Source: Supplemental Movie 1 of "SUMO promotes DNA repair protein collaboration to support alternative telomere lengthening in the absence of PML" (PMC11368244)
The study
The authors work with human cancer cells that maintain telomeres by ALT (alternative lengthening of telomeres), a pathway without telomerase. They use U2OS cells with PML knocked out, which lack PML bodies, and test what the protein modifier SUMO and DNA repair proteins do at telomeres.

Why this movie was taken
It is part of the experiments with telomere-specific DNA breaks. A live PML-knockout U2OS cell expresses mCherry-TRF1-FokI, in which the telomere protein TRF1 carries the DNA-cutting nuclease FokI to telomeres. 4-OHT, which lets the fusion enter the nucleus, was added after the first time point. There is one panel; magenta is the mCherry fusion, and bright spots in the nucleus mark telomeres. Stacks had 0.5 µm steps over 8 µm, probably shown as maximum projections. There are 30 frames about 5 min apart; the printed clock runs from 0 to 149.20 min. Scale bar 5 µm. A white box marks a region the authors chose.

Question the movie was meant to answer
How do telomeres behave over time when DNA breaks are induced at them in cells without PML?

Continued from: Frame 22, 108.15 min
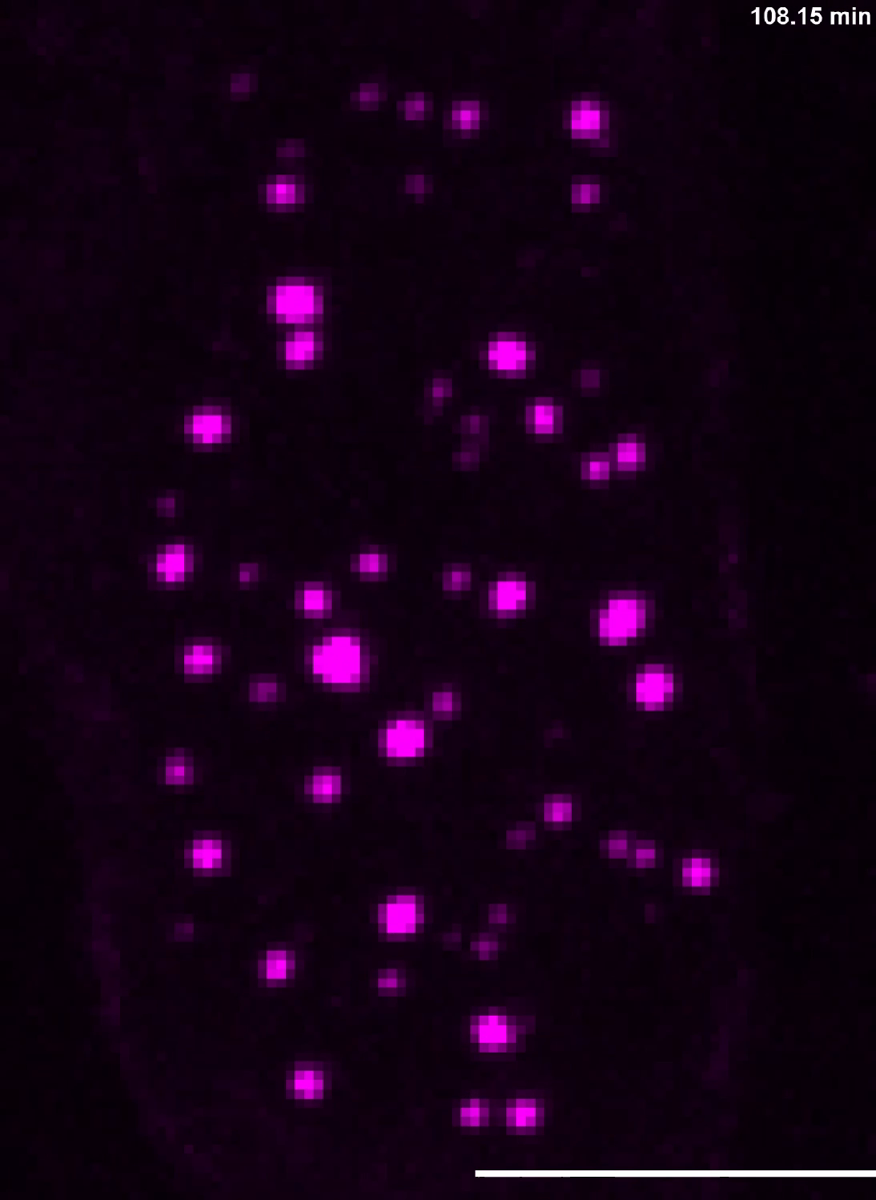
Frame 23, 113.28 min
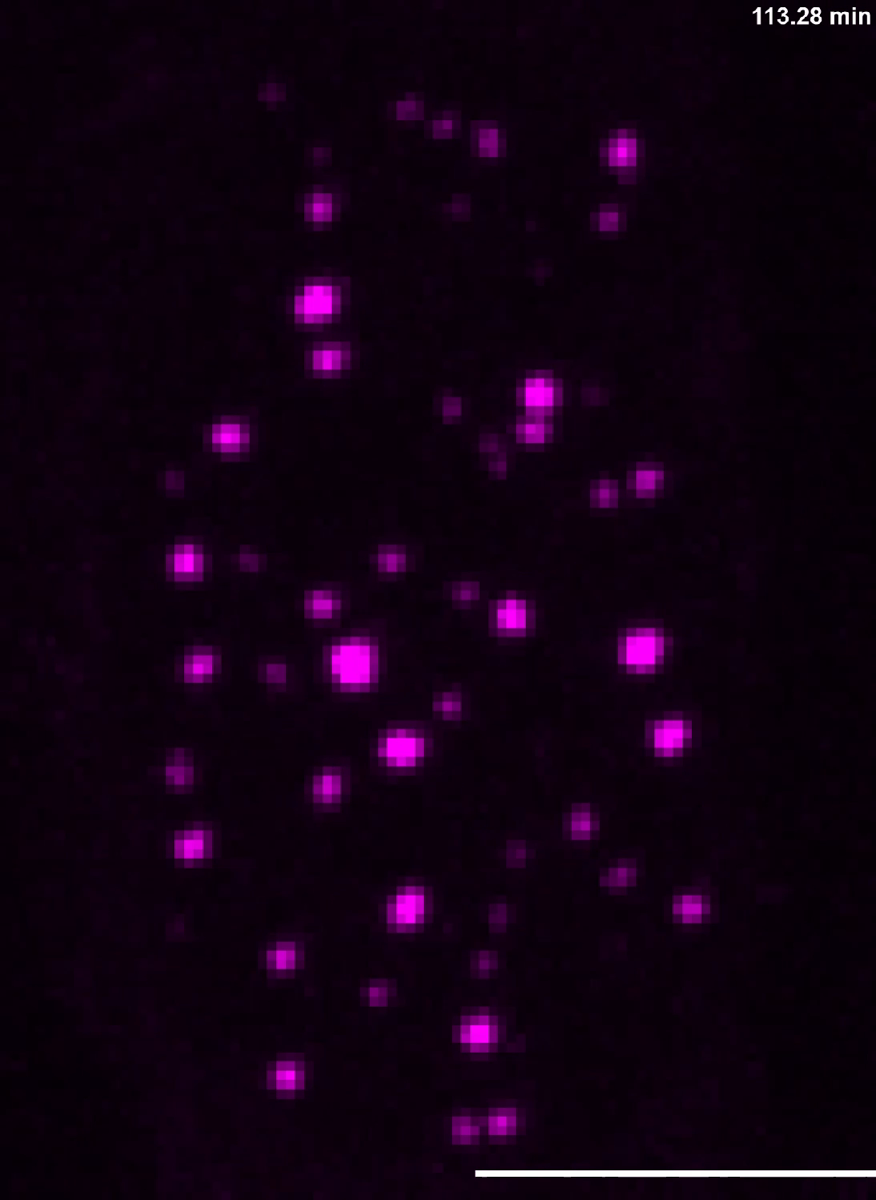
The telomeres renew one earlier contact and probably complete another, while other neighbours drift apart. In the upper nucleus, the two bright foci that had met and parted come back together (about 0.9 to 0.45 µm), one swinging beneath the other until they touch. This second return suggests a loose link or confinement in shared chromatin, though they remain resolved.

In the lower right, the small pair within 0.4 µm becomes one elongated focus and moves away from its edge neighbour (about 0.65 to 0.95 µm), so the join is selective. The bottom pair also closes further, from 0.65 to 0.45 µm.

Meanwhile, the two large edge foci reopen (0.95 to 1.1 µm), so their steady approach was not progress toward merging. The nucleus turns clockwise, which cannot explain these opposing spacing changes. Most foci dim together with the background, more likely bleaching or focus than telomere loss. Repair may hold some contacts without PML, but confined diffusion and depth overlap remain possible.

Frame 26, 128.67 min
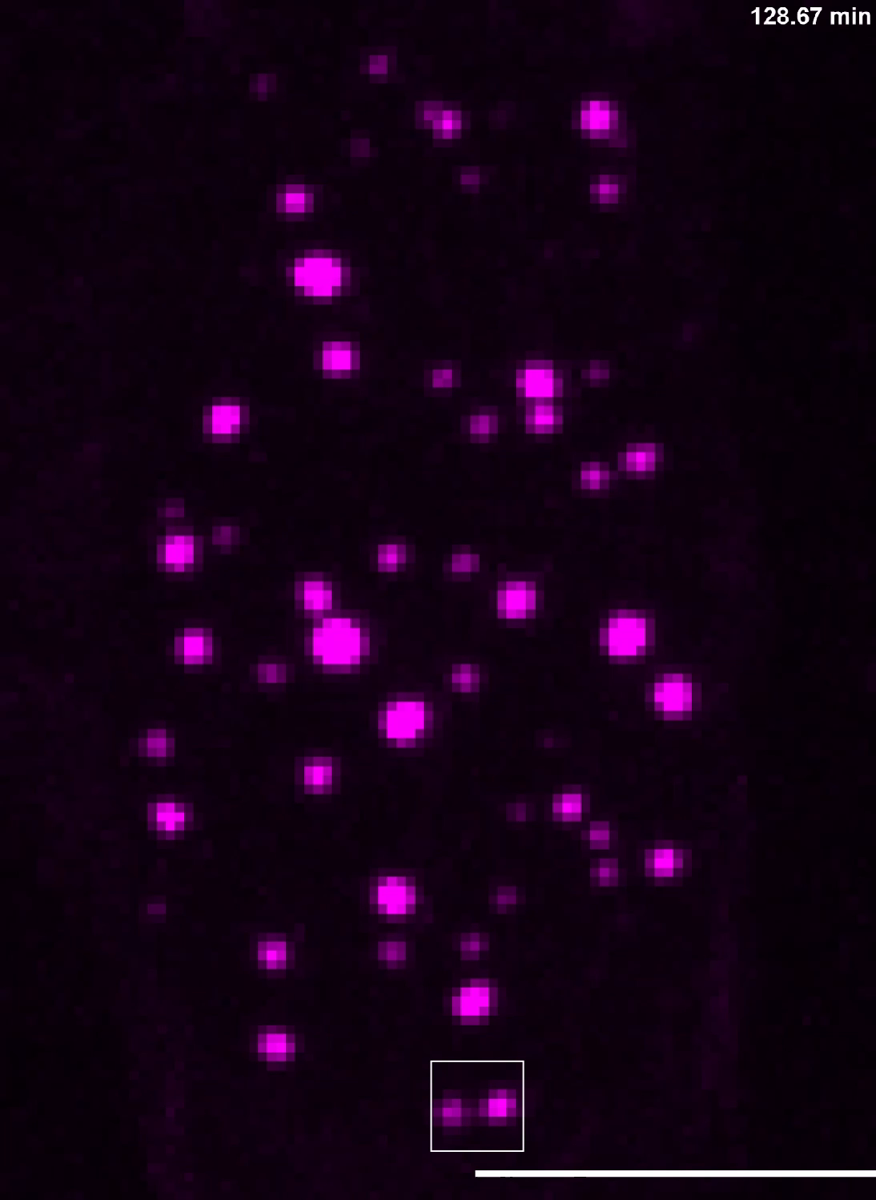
The telomeres keep trading partners, and the lower-right join I called selective fails: its elongated focus resolves into two by about 123 min, now about 0.5 µm apart, with one member nearing another neighbour. That join was probably brief contact or depth overlap.

A small telomere reaches the edge of the largest focus (about 0.85 to 0.7 µm) and remains against it for two time points. Two dim upper-right foci become one focus that stays single throughout and is about twice as bright as either, so both telomeres are still there; this is the best candidate for new retention. The two bright upper foci open to about 0.75 µm and return to 0.45 µm, again suggesting a loose link or confinement. Meanwhile, two upper-left telomeres separate steadily (0.75 to 1.05 µm).

The bottom pair, now boxed by the authors, relaxes to about 0.6 µm and holds there without merging. Its brighter member is the focus that formed from two telomeres by 56.68 min and has stayed single since. Foci brighten again, so the earlier dimming was probably focus rather than bleaching. Encounters without PML are common, but most still do not last; any stabilising repair remains unlabelled.

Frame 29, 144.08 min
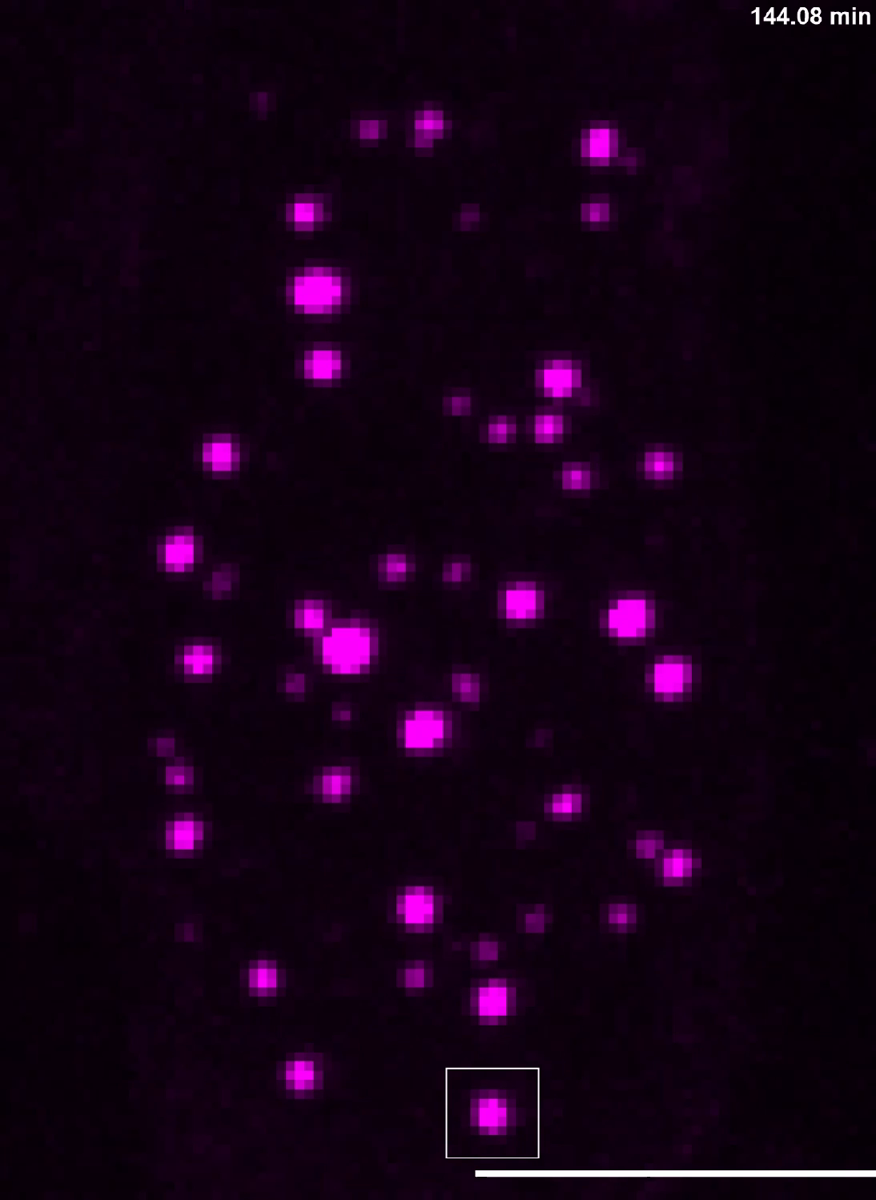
The telomeres complete the contact the authors boxed. The bottom pair, about 0.6 µm apart at 128.67 min, becomes one focus within 5 min, slightly elongated at first, then rounder, and stays single through 144.08 min. Its brightness is close to the sum of the two, despite some saturation, so neither telomere has simply been lost. One partner had itself formed when two telomeres joined by 56.68 min, so the final focus probably holds at least three, built stepwise. The last two partners had stayed within about 1.1 µm of each other since the start, so they probably shared a region of chromatin before joining. Persistence over three time points favours real association without PML. Repair or SUMO-dependent adhesion could hold it, but neither is labelled.

Elsewhere contacts are brief. In the lower right, one small telomere probably overlaps its bright neighbour, then resolves about 0.45 µm away, while the other swings off. Two dim lower telomeres close from 0.7 to 0.45 µm and reopen. A focus at the opposite edge stretches and splits into two. The upper bright pair closes to about 0.35 µm, then relaxes to 0.6 µm, while the largest focus keeps its small companion. Clustering therefore remains selective and local, with most ends still apart.

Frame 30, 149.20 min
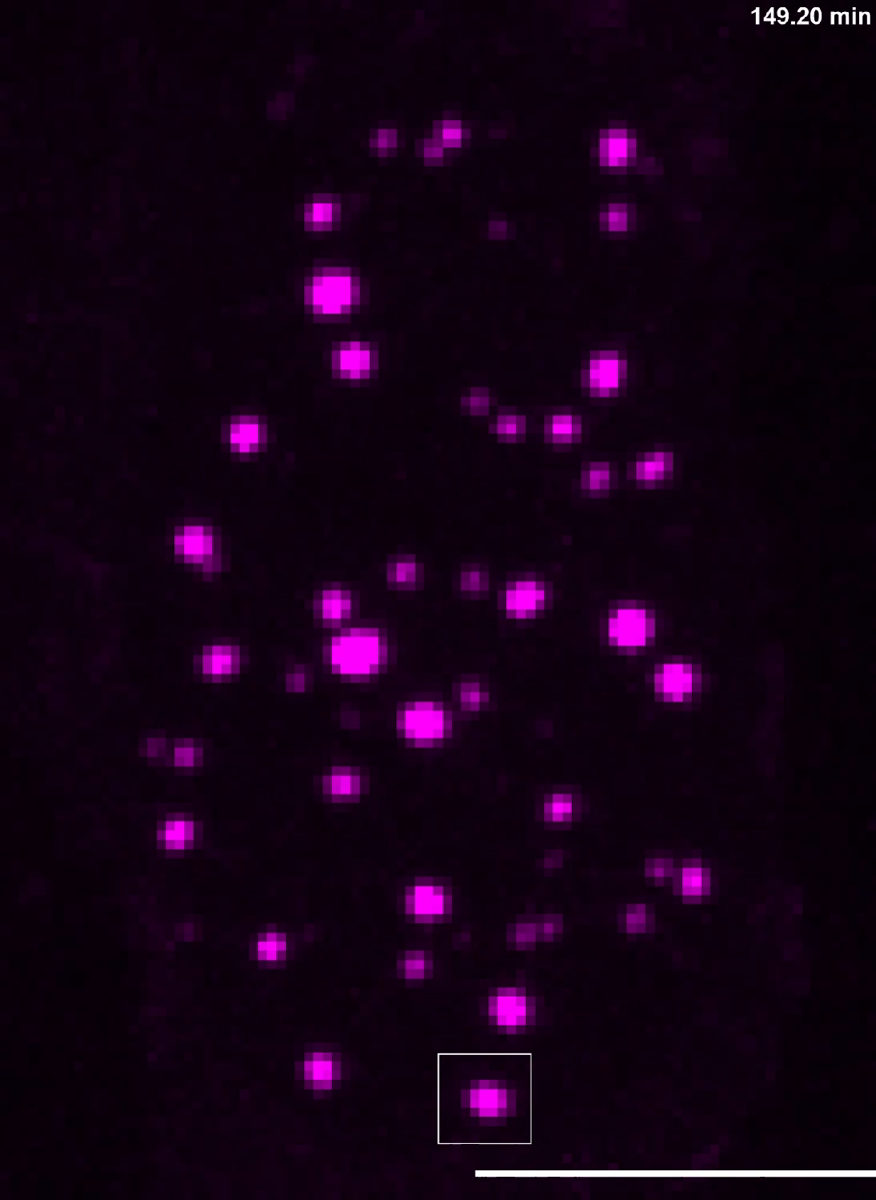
The telomeres end the movie as they have behaved throughout, with many contacts exchanged and a minority held. The boxed join stays a single focus for a fourth time point, even as its nearest bright neighbour comes closer (about 1.4 to 1.15 µm), which strengthens the case for real association without PML. Several earlier joins, including the edge focus formed by 25.76 min and those in the mid-nucleus, upper nucleus and opposite edges, are also still single, so retention has accumulated slowly rather than resting on one event.

Near one edge, a dim telomere swings in from about 0.65 to 0.3 µm and touches its bright partner. The two dim lower telomeres close again (0.7 to about 0.3 µm), another return suggesting shared, confined chromatin. The upper bright pair opens to about 0.85 µm, so its link is loose at best. The largest focus keeps its small companion at about 0.7 µm.

After nearly 150 min, just under 50 foci remain scattered, compared with about 80 at 25.76 min. PML is therefore not needed for telomeres to meet and sometimes stay together, but no large cluster has gathered. Repair or SUMO may hold the lasting contacts; this movie labels neither and has no uncut control to show that breaks increased the motion.

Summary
This U2OS cell maintains telomeres by ALT, in which ends copy repeats by homology-directed repair, but it lacks PML bodies to gather them. 4-OHT lets TRF1-FokI enter the nucleus and bind TTAGGG repeats, where FokI should cut. The fusion had already leaked onto some telomeres at 0 min. Bright foci double within about 5 min and level off by about 26–36 min; the cytoplasmic haze thins clearly only after 20.61 min. Cutting was probably under way early, but no marker shows it.

Telomeres then repeatedly approach, touch and part by tenths of a micrometre, independently of the nucleus's rotation. Most contacts last one or two time points. A minority, about ten, appear to hold to the end: an edge pair by 25.76 min, a mid-nuclear pair by 36.08 min, an upper trio, a bottom pair and one join near each of two opposite edges by 56.68 min, an upper pair at 61.83 min, two small upper telomeres at 87.57 min, an upper-right pair at about 118 min, and the boxed pair at about 134 min. At 149.20 min most telomeres remain scattered. Repair or SUMO-dependent adhesion could hold the lasting joins, but neither is labelled.

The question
The movie answers this partly. Without PML, telomeres exposed to TRF1-FokI stay mobile within local regions, meet often and sometimes stay together, but do not collect into a few large clusters. The best evidence is that several joined foci carry about the summed brightness of their members and keep it for the rest of the movie, as in the edge join at 25.76 min and the bottom join at 51.54–56.68 min. The focus from that bottom join is one partner in the boxed fusion, so clustering there is stepwise and probably involves at least three telomeres. If this is a maximum projection, telomeres at well-separated depths would not add their signals, which favours real proximity. PML is therefore probably not essential for telomere association. The movie cannot show that breaks drive it, or that SUMO or repair proteins hold it. In one PML-knockout cell from the same study, with no TRF1-FokI and non-interacting mutant SUMO3 recruited, TRF1 foci moved relative to neighbours almost as much (about 0.15 against 0.17 µm in 5 min, 0.36 against 0.47 µm in an hour). Much of the motion here may therefore be ordinary chromatin movement, although it is one cell each, with different labels.

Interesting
1. Large foci can stay close without fusing. The two bright edge foci remain roughly 0.75–1.55 µm apart from 46.39 to 149.20 min, while lasting joins mostly involve smaller telomeres. Large foci may be less mobile or tethered separately. Confidence is low to moderate, because small foci disappear easily into bright ones. Unsaturated 3D tracking could relate focus size to joining.

2. Telomeres keep their neighbourhoods. Bright foci largely preserve their arrangement, pairs part and return, and the boxed partners stay within about 1.1 µm from the start until they join, suggesting that local chromatin chooses partners. Spacings between neighbours still drift further over an hour, so this is slow wandering rather than a rigid cage. Confidence is moderate. Comparing pair distances with nuclease-dead FokI, or after RAD51 depletion, would separate passive confinement from repair-driven motion.

3. Detectable foci decline from about 80 at 25.76 min to 60–65 at 46.39 min and just under 50 at 149.20 min, mostly among dim ones. Isolated dim telomeres that can be followed do not fade, so bleaching is unlikely to explain most of it, and about ten lasting joins account for part. Telomere loss, or movement out of the imaged depth, could supply the rest. Focus number did not fall in the uncut cell, but foci there also showed some lasting brightness steps, so dependence on breaks stays open. Confidence is low to moderate. Summed, unsaturated intensities and telomere FISH at fixed times, with an uncut control, would distinguish these.

